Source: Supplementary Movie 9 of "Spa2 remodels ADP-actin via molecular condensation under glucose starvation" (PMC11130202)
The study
The authors abruptly remove glucose from living budding yeast, or block energy production with drugs, film the actin cables (thin bundles of actin filaments), and test what the protein Spa2 and its parts do there.

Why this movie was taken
It compares three yeast strains, each carrying a shortened version of Spa2. Left panel: spa2(1-535). Middle: spa2(281-535). Right: spa2(1-281), the predicted disordered region. Numbers are the amino acids kept. In all three, the grey signal is Abp140-3×GFP, an actin-binding protein fused to GFP that marks actin cables; Spa2 itself is not labelled here. Cells stuck to coverslips were filmed by spinning-disc confocal microscopy with structured illumination during glucose starvation. The printed clock runs from 00:00 to 05:00 (minutes:seconds) over 6 frames, so about 1 min apart if evenly spaced. Scale bar 2 µm. The same strains were filmed separately with the drug 2-DG; the file order indicates that this is the glucose-starvation movie.

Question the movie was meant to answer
Does the actin cable signal change during five minutes of glucose starvation, and does this differ between the three Spa2 versions?

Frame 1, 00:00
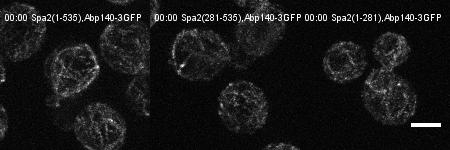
Actin cables in budding yeast are tracks for growth: formins at the bud tip and neck assemble filaments, crosslinkers bundle them, and myosin V carries secretory vesicles along them toward the site of expansion. Spa2 is a polarisome scaffold that, from other work, helps concentrate the formin Bni1 and its partners at that site. Cables normally turn over within about a minute, and recharging actin monomers costs ATP, so removing glucose tests both filament supply and disassembly. The truncations ask which part of Spa2, including the predicted disordered region (1-281), matters for what follows.

At 00:00 all three strains still have Abp140-marked actin. In the central spa2(1-535) cell, cables run along the cortex and seem to converge on a bright cortical focus, possibly a polarity site or several cable ends overlapping. One spa2(281-535) cell has a curved cortical bundle and a similar focus, while its neighbour shows mostly short strands and puncta. The spa2(1-281) cells carry a finer mesh with a few short strands. With so few cells at different growth stages and focal heights, these differences cannot yet be assigned to the Spa2 versions. This is the reference state, although the delay since glucose removal is not given.

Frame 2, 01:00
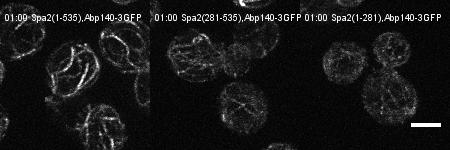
Within a minute, the spa2(1-535) cells have reorganised their actin from a fine mesh into fewer, longer and brighter Abp140-marked cables. All four cells in view carry them, some crossing the cell body, so this is unlikely to be one cell's growth stage. Total Abp140 signal barely changes, while the brightest strands of the central cell gain about half again in intensity and the mesh between strands dims slightly. Existing filaments are therefore probably being gathered into bundles, though continued formin assembly could contribute. In other work, glucose withdrawal drops yeast ATP from about 2 mM to below 0.3 mM within 30 s (PMC7618711) and stabilises cables (Xu and Bretscher 2014, cited in PMC5349148), so slower disassembly may help.

The spa2(281-535) cells respond more weakly: one shows several thin, roughly parallel cables and a bright hooked bundle at its rim, without its earlier focus, while its neighbour has a few faint crossing strands and one short bright cortical bar. The spa2(1-281) cells form no comparable cables; their short strands give way to dim puncta and a loose mesh. Signal falls in the joined pair but not in the third cell, so a change of focus is as likely as filament loss. So far the 1-281 region alone does not appear sufficient for robust bundling, but the sample is small.

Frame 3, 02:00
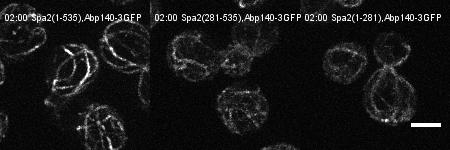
The spa2(1-535) cells keep bright Abp140-marked cables but have not locked them in place. In the central cell, a long bundle now joins others at a cortical convergence point, beside a short bright segment, and the neighbour's arched cable is replaced by one on a different course. Bundles may be sliding, or some are still being disassembled and rebuilt; one-minute sampling cannot separate these, and cell rotation or focus could contribute.

Both single-fragment strains also now show their most extensive cables so far, so neither is unable to build them. The spa2(1-281) cells have long, thin cables, several converging where the large cell meets its smaller partner, probably a bud neck, where the formin Bnr1 normally nucleates cables. One spa2(281-535) cell has exchanged its parallel cables for a bright, branched bundle curving along the cortex and into the cell body, and its lower neighbour has gained a straight cortical cable and several short strands.

Cables look about 0.2 µm wide in all three strains, close to what this microscope can resolve, so width does not separate them. Those of spa2(1-535) are roughly two to three times brighter, if the panels share one display scale, and so probably hold more filaments each. The strains differ in how much actin each cable holds, rather than in having cables at all.

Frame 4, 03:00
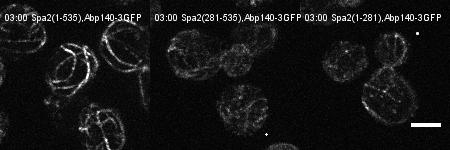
The spa2(1-535) cells now begin to hold cables in place. In the central cell the long arched bundles and their cortical convergence point keep nearly the same layout as a minute ago, as, with a small shift, does the bright cortical bundle in its neighbour; the pattern correlation between successive frames rises to about 0.7 in both, from 0.1-0.2 over the preceding minute. Stabilisation is not uniform: the lower cell's broken segments now read as longer, more continuous cables, and the cell at the field edge still redistributes its cortical bundle. Yeast cables normally grow and turn over at about 0.3-0.7 µm/s (PMC7900418), fast enough to renew a cell-length cable in well under a minute, so a fixed layout for a minute suggests that turnover has slowed.

The spa2(1-281) cells do not retain theirs. The long cables converging on the probable bud neck have largely given way to puncta, a beaded line across the larger cell and one short cortical bundle; the smaller cell has thin strands. Their filaments are probably still being severed or disassembled, although a focal shift could contribute. The spa2(281-535) cells also keep remodelling, into a finer, dimmer mesh with a few curved strands. Their overall dimming since the start is no greater than in spa2(1-535), so bleaching could account for the fading but not for the rearranged strands.

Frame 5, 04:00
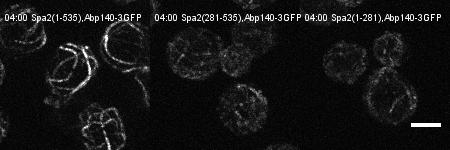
The spa2(1-535) cells have now kept their main actin bundles for about two minutes, much longer than rapid cable turnover would normally allow, which strengthens the case for slowed turnover. The central cell's arched cables and convergence point keep their course, while its neighbour's main bundle settles closer against the cortex and the faint strands inside it fade. Stabilisation is not absolute: the lower cell keeps its main cable while thinner strands around it rearrange into a linked network, perhaps by further bundling.

The spa2(1-281) cells are still exchanging their filaments. The large cell's beaded line and cortical bundle are gone, and a short strand and cortical puncta lie on its other side; its smaller partner's thin strands have mostly broken up. A focal shift could contribute, as the signal now sits mainly at the rim. The spa2(281-535) cells also exchange filaments rather than simply losing them: the larger cell is left with short segments and puncta, while the lower one gives up its curved strands and gains a bright cortical band and a short rod. Neither fragment alone therefore matches 1-535 here. Spa2 is unlabelled in this movie, but in the companion glucose-starvation movie Spa2(1-535)-GFP lies along cable-like bundles, 281-535-GFP stays in puncta and a bud, and 1-281-GFP stays diffuse. Association with cables may thus need both regions.

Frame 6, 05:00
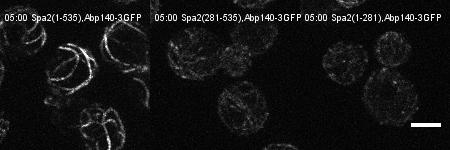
The spa2(1-535) cells end five minutes of starvation still holding their Abp140-marked bundles. The central cell's arches have kept their course since about 02:00, and its neighbour's main bundle has stayed along the cortex with only small shifts, so turnover is probably strongly slowed. The lower cell now keeps most of its linked network as well as its main cable, with only the finest loops at one side fading, so even its thinner cables are becoming stable.

The spa2(1-281) cells have lost their last clear strand and retain only faint, scattered puncta. The spa2(281-535) cells still exchange filaments: the lower cell's cortical band gives way to short strands across its middle, and the larger cell shows faint, wavy ones. Some of the fine mesh in these dim cells may be structured-illumination reconstruction noise.

Over the five minutes total signal falls by about 19% in spa2(1-535), 24% in spa2(281-535) and 45% in spa2(1-281). Bleaching and focus could explain much of the first two, so the strains with cables are best separated by what persists, not by overall brightness. Lasting cables appear only with 1-535, suggesting both regions are needed together, though few cells were filmed and the fragments' abundance in these strains is not shown.

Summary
Yeast actin cables are formin-built tracks for vesicle delivery to the growth site. They normally grow and turn over at about 0.3-0.7 µm/s (PMC7900418), so a cable that stays put for minutes points to slowed turnover. At 00:00 all three strains carry Abp140-marked mesh, short strands and some cortical cables. By 01:00 the spa2(1-535) cells have gathered their actin into fewer, longer and brighter bundles with almost no change in total signal. These still change course up to about 02:00. From then to 05:00 the central cell's arches keep their layout and its neighbour's main bundle stays at the cortex with small shifts; the lower cell settles later, into a linked network that largely persists from 04:00. The spa2(281-535) cells form thin parallel cables at 01:00 and their most extensive bundles at 02:00, then keep exchanging and losing strands. The spa2(1-281) cells show long, thin cables at 02:00, probably reaching the bud neck, but by 05:00 keep only faint puncta. Glucose withdrawal cuts yeast ATP from about 2 mM to below 0.3 mM within 30 s (PMC7618711), which fits the speed of the change. Slowed disassembly probably explains the persistence in 1-535, perhaps with Spa2 holding filaments together. Spa2 is not visible here, but in the companion glucose-starvation movie Spa2(1-535)-GFP runs along cable-like bundles, whereas 281-535-GFP stays in puncta and a bud and 1-281-GFP stays diffuse.

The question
Yes, the cable signal changes during starvation, and the change differs between strains. Spa2(1-535) cells gain bright cables between 00:00 and 01:00 and hold the main ones from 02:00 to 05:00. Spa2(281-535) cells show weaker, short-lived cables, most extensive at 02:00. Spa2(1-281) cells show transient thin strands (02:00 to 04:00) and end dim at 05:00. Apparent width is about 0.2 µm in all, near the resolution limit, so brightness and persistence separate the strains, not thickness. Total signal falls by about 19%, 24% and 45% respectively; bleaching could explain much of the first two. The 1-535 response resembles wild-type cells in a companion glucose-starvation movie, where bright bundles also form and then persist to five minutes. The movie answers clearly for these cells, but only partly for cause. It suggests that 1-281 and 281-535 must be joined for lasting cables. Few cells, focal shifts, unknown fragment abundance and no spa2Δ or glucose-fed control in this movie leave that unproven. Region 1-281 also contains the Spa2 Homology Domain, in about the first 150 residues (PMC8824340), so its role need not be disorder alone. In the companion 2-DG movie, cells labelled 1-281 do form bright bundles by 03:00 that are still changing at 05:00, although that movie gives two panels the same label. Loss of cables with 1-281 may therefore not be general.

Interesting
1. Cable formation and retention may be separable. Both spa2(281-535) and spa2(1-281) cells make cables by 02:00 but do not keep them. Either fragment may permit assembly or bundling without protection. Confidence is moderate that cables appear and vanish, low for the mechanism; focus could mislead. Test: fast three-dimensional imaging, with formin inhibition after starvation begins.

2. As spa2(1-535) bundles brighten, the mesh around them fades while the central cell's mean signal rises only about 20% by 02:00 and then returns to its starting level. Existing filaments may be gathered into bundles, or patch actin may supply new cables. Confidence is moderate for the redistribution, low for its source. Test: measure total and bundle Abp140 signal alongside a patch marker such as Abp1, and photobleach the bundles.

3. Stabilised spa2(1-535) bundles curve along the cortex, and the lower cell builds a linked network by 04:00 that mostly survives to 05:00. Crosslinked bundles may outgrow the cell and bend, while weaker strands join them. Confidence is moderate for the curvature and the network, low for joining. Test: image faster in fimbrin (Sac6) mutants, and restore glucose to see whether polarised cables return.

